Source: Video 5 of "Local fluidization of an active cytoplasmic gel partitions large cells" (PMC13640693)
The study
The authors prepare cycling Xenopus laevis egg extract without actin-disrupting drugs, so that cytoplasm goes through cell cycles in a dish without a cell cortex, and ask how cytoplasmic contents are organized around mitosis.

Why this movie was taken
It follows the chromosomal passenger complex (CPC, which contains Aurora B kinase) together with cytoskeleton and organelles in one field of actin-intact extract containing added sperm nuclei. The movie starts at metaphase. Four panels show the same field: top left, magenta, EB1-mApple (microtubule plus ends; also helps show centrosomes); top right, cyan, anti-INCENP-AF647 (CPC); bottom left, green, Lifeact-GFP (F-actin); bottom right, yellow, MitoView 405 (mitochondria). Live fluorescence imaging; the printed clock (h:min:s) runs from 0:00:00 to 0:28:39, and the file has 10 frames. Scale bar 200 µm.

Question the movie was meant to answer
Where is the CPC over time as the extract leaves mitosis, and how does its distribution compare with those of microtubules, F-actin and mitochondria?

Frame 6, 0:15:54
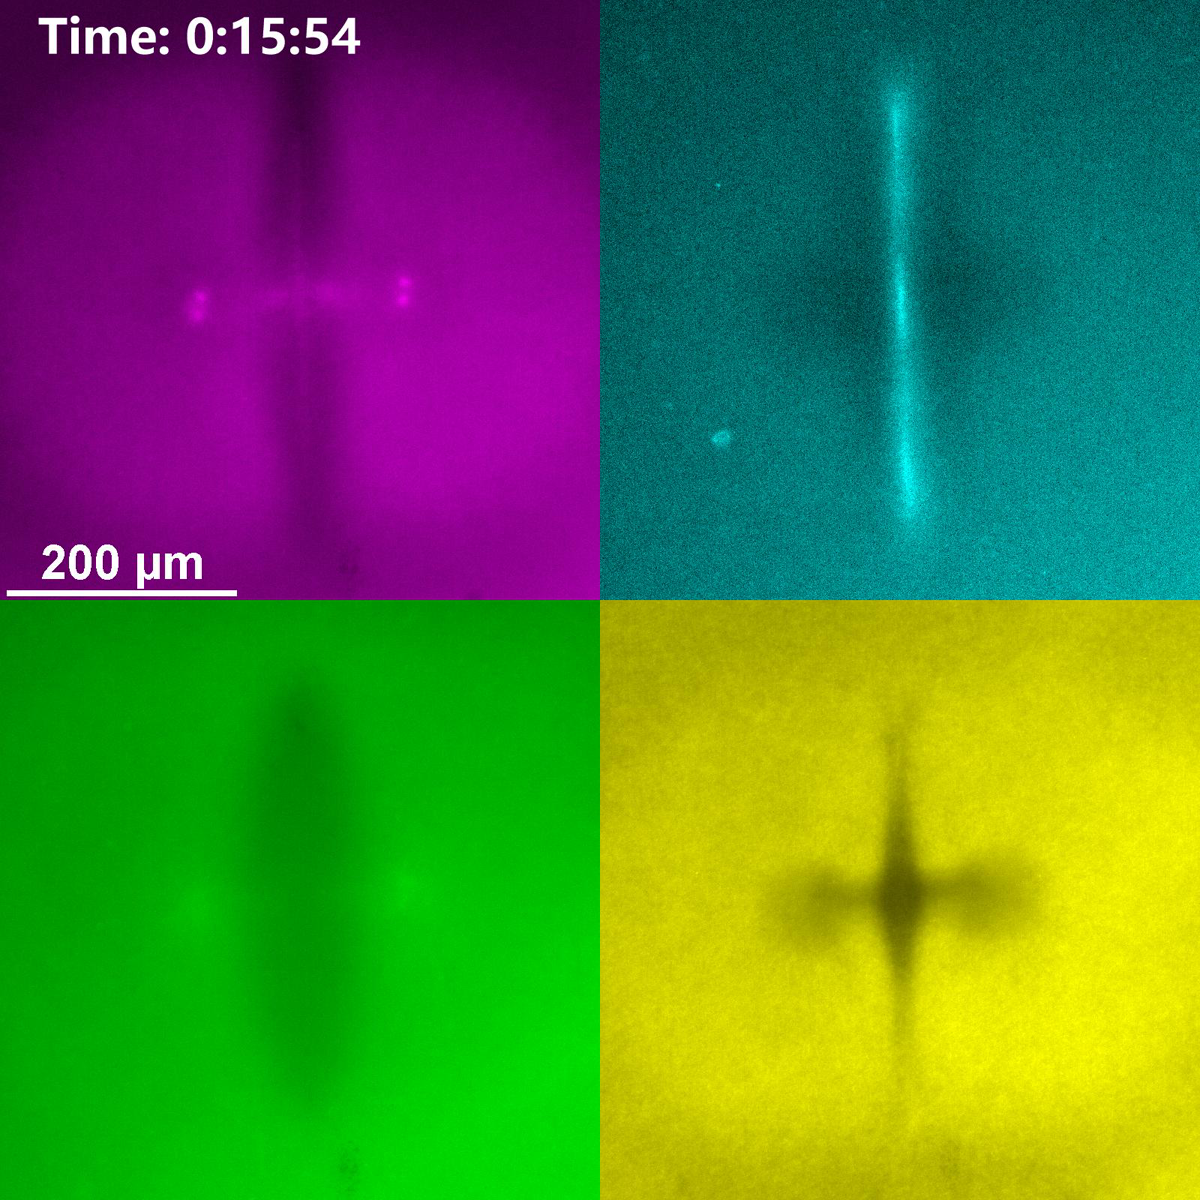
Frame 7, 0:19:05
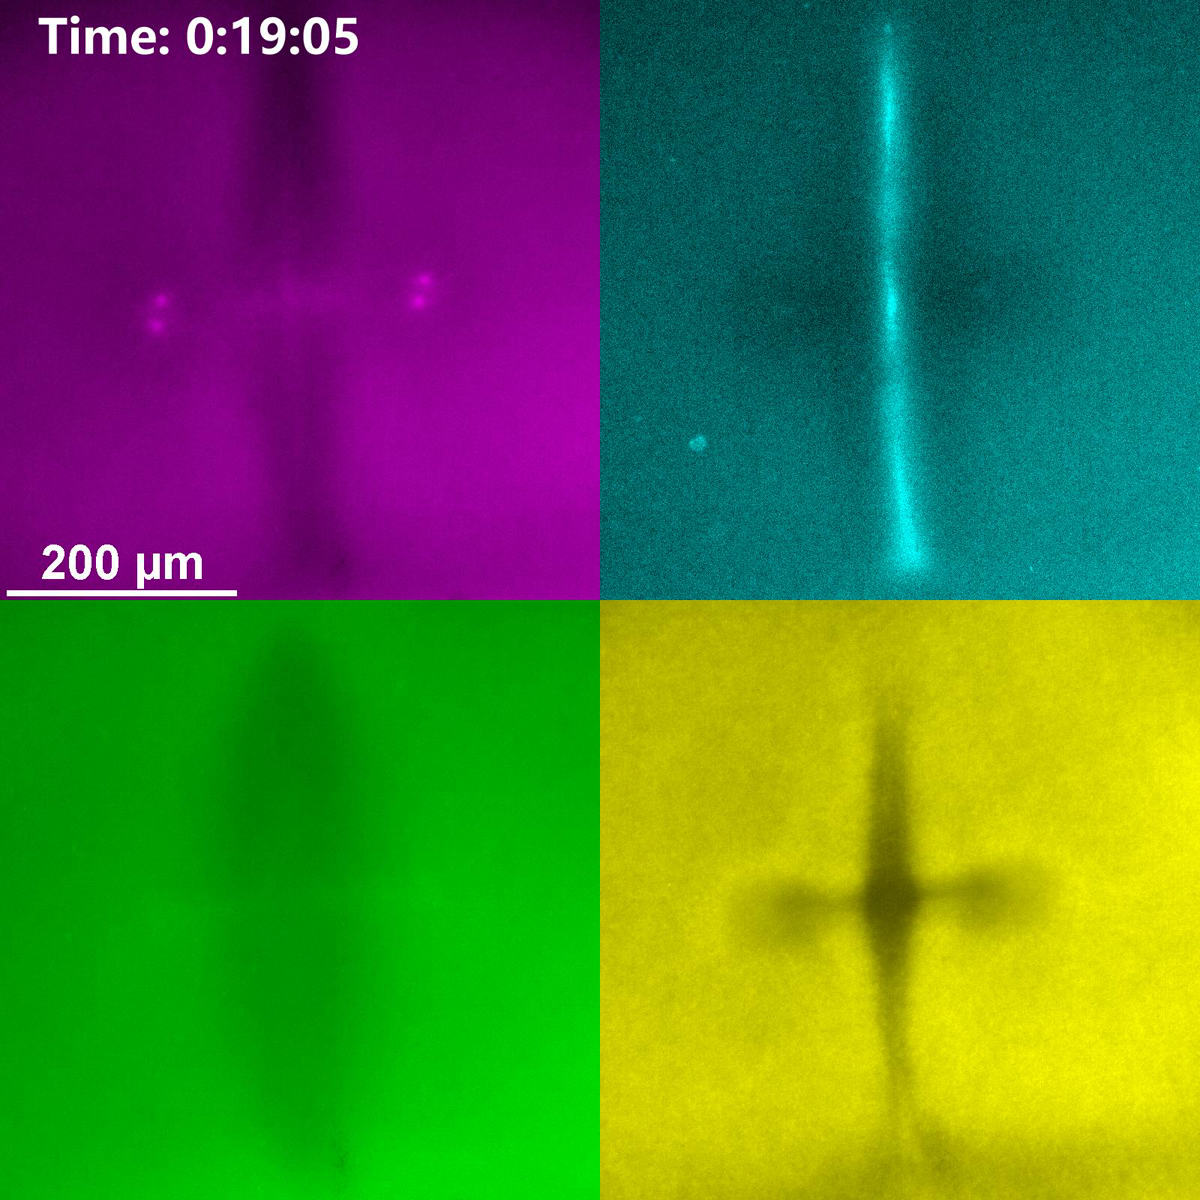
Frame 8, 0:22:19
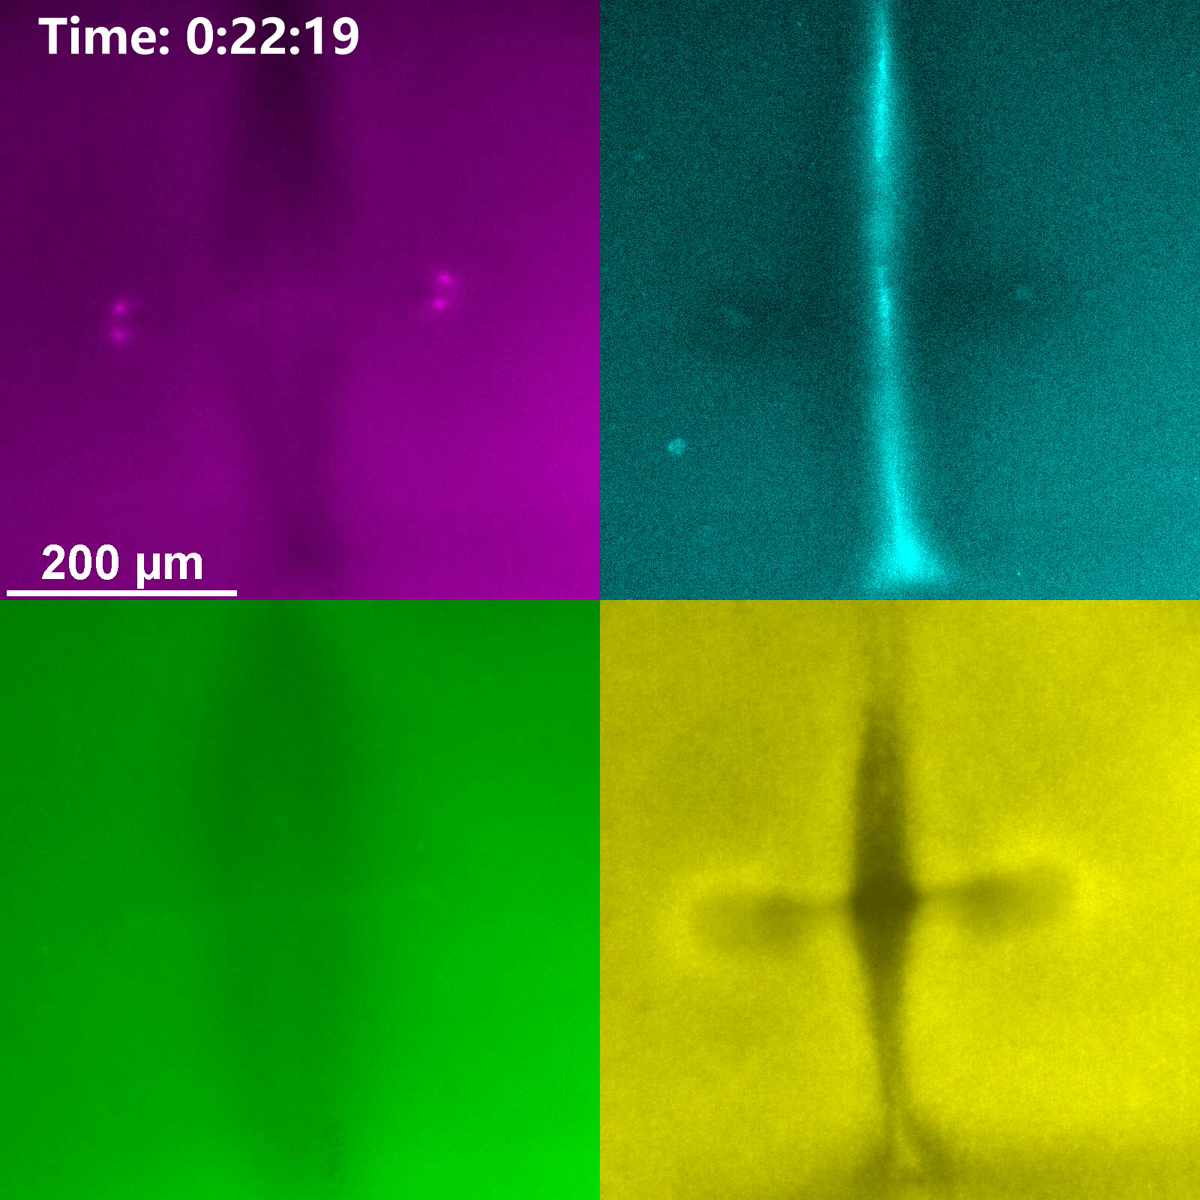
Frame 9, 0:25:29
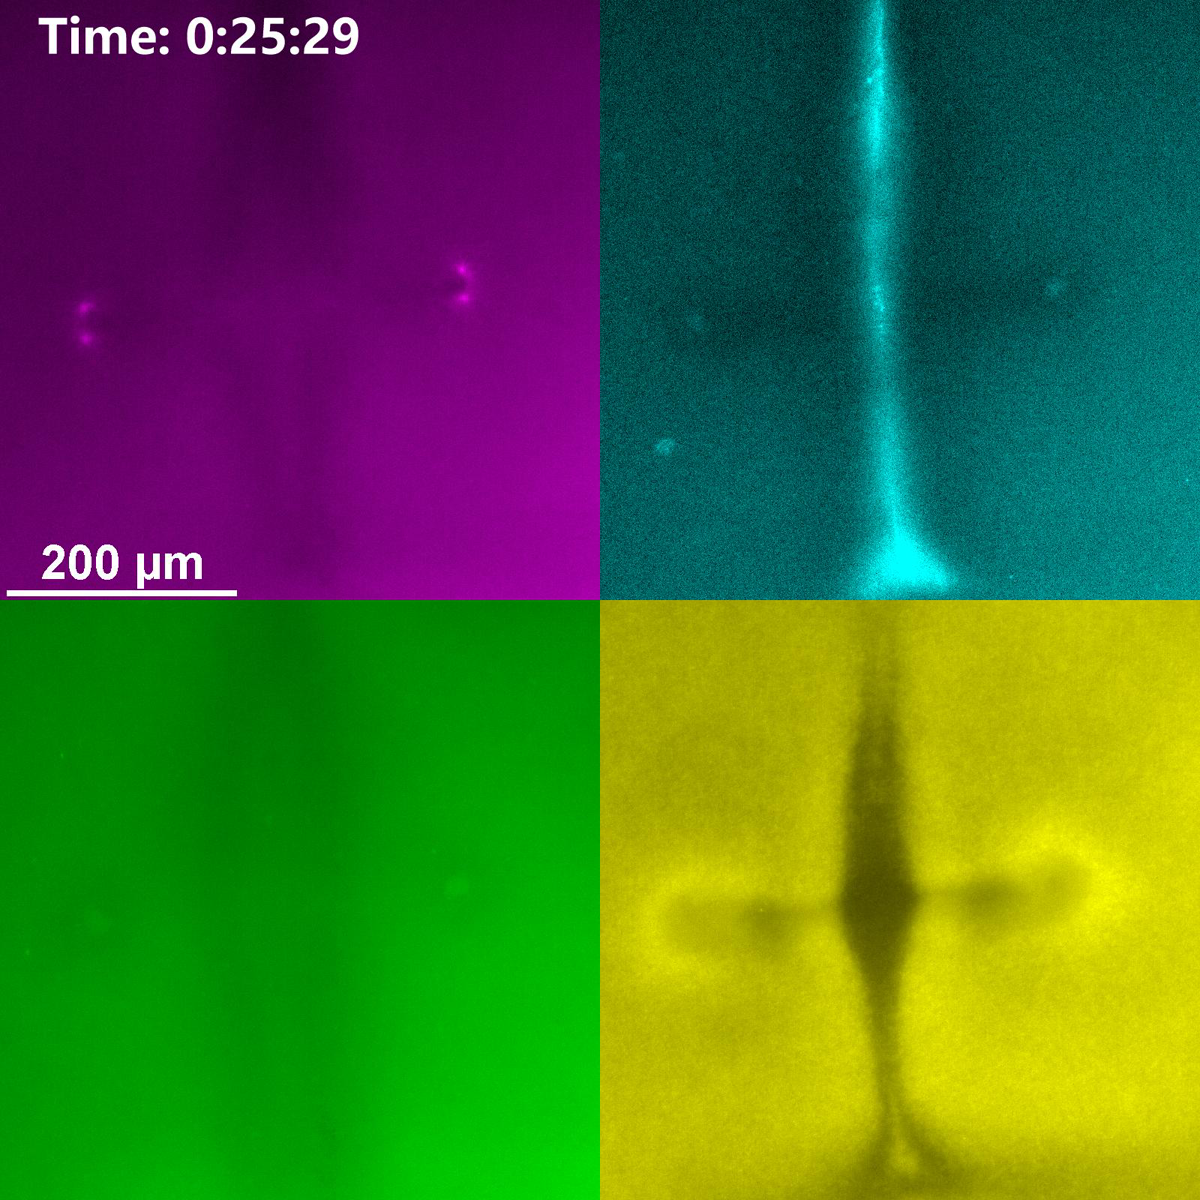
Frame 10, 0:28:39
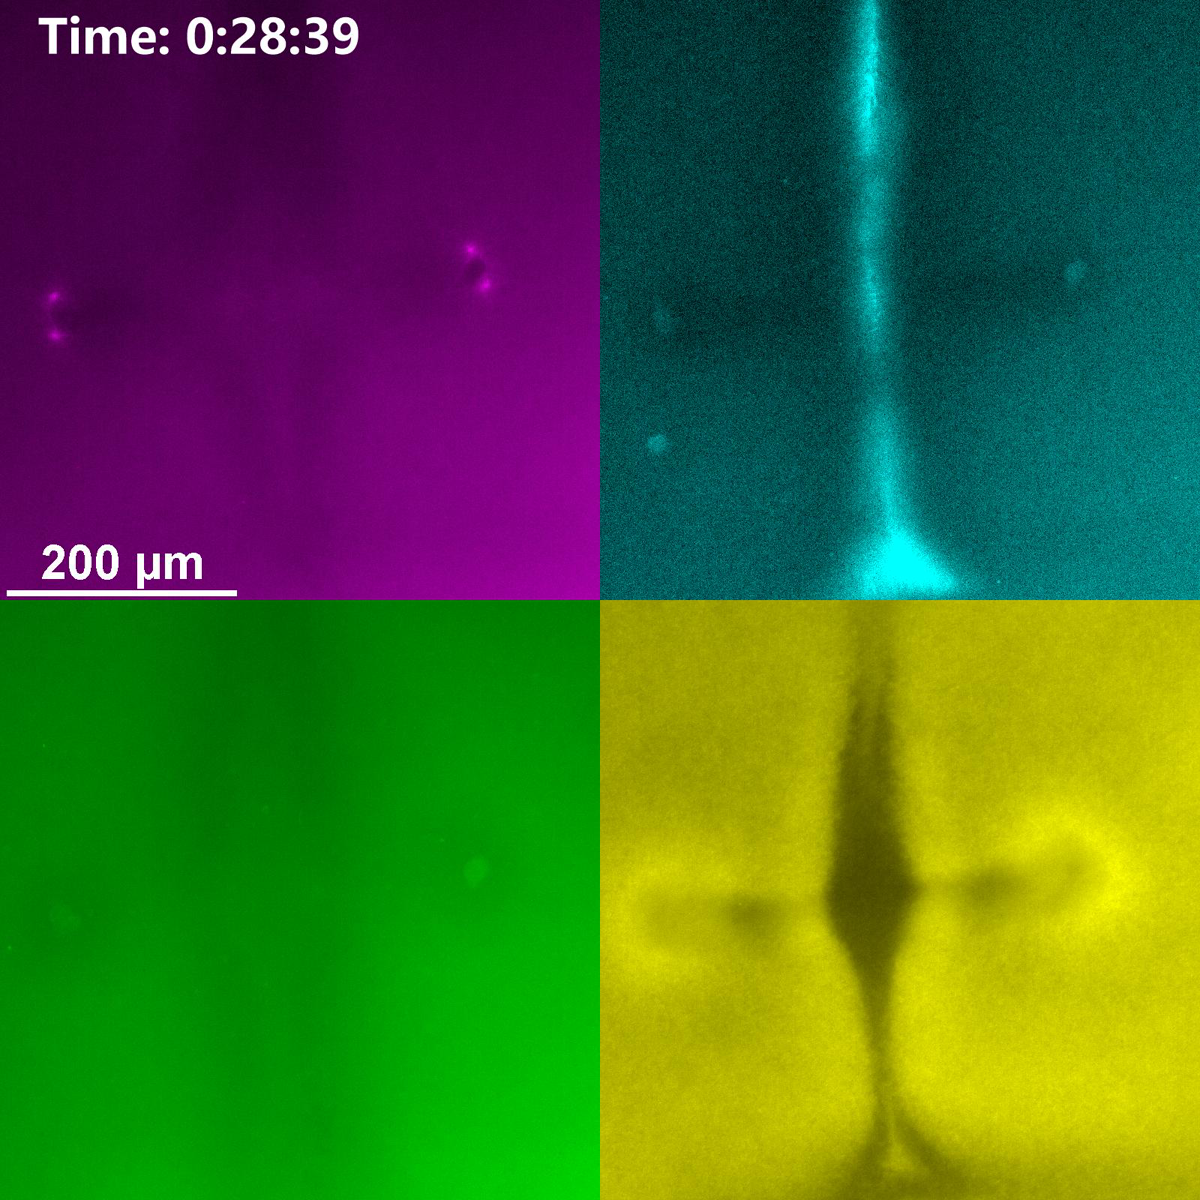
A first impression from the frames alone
CPC fills a bright triangle at a forked boundary end although mitochondria persist inside. Frames: the CPC end stops advancing, fans into a triangle about 70 µm wide, and keeps brightening. Mitochondrial clearing forks along its sides, with mitochondria still inside and a mitochondria-poor band spreading sideways near the field edge. Inference: this may be a three-way junction with neighbouring asters, where microtubules meet at several angles and CPC spreads over an area instead of compacting into a line. High CPC without clearance suggests clearance needs pulling from two opposed sides, or time. The extract edge or a pool of CPC-bearing material are alternatives.

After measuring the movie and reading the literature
Division-plane protein pools where a boundary ends
In one movie of frog egg extract, one end of a stripe of cell-division proteins spreads into a growing triangle, probably where it meets another boundary, and mitochondria are lost from the triangle's edges first while a small pocket stays in its middle.

After mitosis in this extract, sister asters meet along a line that recruits the CPC, and organelles and F-actin are cleared there. The first reader saw the lower end of this line become a bright triangle with mitochondria still inside, and proposed a three-way junction where CPC fails to clear.

What was not tested comes first. There is one such end, in one movie, at the crop edge. No third aster is visible, none of the other five movies opened has a CPC channel, and the paper's figures could not be opened.

The triangle is real. The CPC tip slows near the bottom of the field and widens from 30-35 µm to 92-98 µm in ten minutes, while the stripe near the upper end is 36-41 µm. Its signal rises 5.5-fold from frame 6, a lower bound because of clipping. The middle of the stripe levels off, but the upper end also more than doubles, so continued gain is not special to the triangle.

The mitochondrial part is half right. A pocket about 25 µm wide stays at about three quarters of the surroundings, but 77% of the CPC-bright area falls below 0.7 by the last frame. Mitochondria are lowest within 10 µm of the triangle's edge (0.60) and highest 25-30 µm in (0.81), so clearing appears to proceed inward. This is a pattern; its cause is untested. CPC without clearing is therefore mostly a matter of place and time within the triangle, and the two-opposed-asters idea has no support.

A junction is the most likely setting. Asters fill the field at the top, with EB1 up 40-50% in frame 7, yet EB1 at the lowest rows stays near its starting level. A mitochondria-poor band appears there only after frame 5. In the microtubule movie, midzones end in wide dark junctions between neighbouring asters. Against this, the band is nearly absent on the far left, carries almost no CPC, and the EB1 rebound expected from a lower aster is only 2-5%. An unseen obstacle or extract edge remains possible.

The split cleared line is not unique. A LysoTracker movie, probably the LatB-treated Video 4 (inferred from its panels), shows two cleared lines with vesicles between them.

CPC between neighbouring asters, local disassembly, and organelle flow along these zones were already reported (PMC7759381). What is left is a small, single instance of CPC spreading over an area with edge-first clearing.

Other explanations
1. Extract edge, bubble or obstacle just outside the crop, about 15%. FOR: the end lies at the crop edge, a small dark debris patch is near the right fork, and a barrier would also stop EB1. AGAINST: all four channels were even to the bottom rows in frames 3-4, before the asters arrived.
2. Aster-front sweep of mitochondria rather than a boundary, about 10%. FOR: the lopsided band and a bright mitochondrial halo at the aster edge in frames 5-6. AGAINST: the band stays and deepens for 12 min, and the asters stop there but not at the top.
3. CPC spreading because the midzone end is simply older or looser, no third aster, about 10%. FOR: the upper end also brightens. AGAINST: upper width is 36-41 µm against 92-98 µm.
Compatible contributor: inward flow along the fluid midplane feeding organelles into the pocket. Flow is reported and drawn in the bead movie; here frames are 3.2 min apart and pocket level is constant, so it is untested.
Display clipping or bleed-through: under 5%. Clipping affects the core only; cleared base and lighter pocket have equal CPC.

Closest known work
Nearest opened: PMC7759381 (keyword passages only). CPC localizes to interaction zones between neighbouring asters in egg extract (its Fig. 2A, citing Nguyen 2014), these zones locally disassemble microtubules and F-actin, and organelles flow along them opposite to aster movement. Left as new: the measured triangular spread at one boundary end and the edge-to-core gradient of mitochondria inside it.

PMC13640693 (source, opened): CPC at the midplane with organelle clearing; no triangle or pocket in the text read.

PMC12516129 (keyword passages): centrosome-free asters in border zones, plus ends inward, needing MKLP2 and Aurora B, accumulating MKLP1, active RhoA and F-actin. It shows cytokinesis signals gathering in a compact spot within a border; it is made without centrosomes or chromatin, so differs.

Nguyen 2014 and Field 2015/2019 were not found in the searches and are known only by citation.

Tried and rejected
Bleed-through: rejected. Fixed shading: rejected by ratio to frame 2. Mitochondria kept throughout the triangle: rejected. Rest of the boundary at a plateau: rejected for the upper end, true only for the middle. Proof of a third aster from EB1: rebound of 2-5%, too weak alone. A band reaching evenly to both sides: rejected, weak on the left. CPC along the band: only a few percent. Forking as unique to a junction: rejected; the LysoTracker file shows a split line with a central peak (133, 149, 134) near an end, though its frame 5 profiles are less clear. Bead-flow, needle and medaka movies carry no CPC or mitochondria.

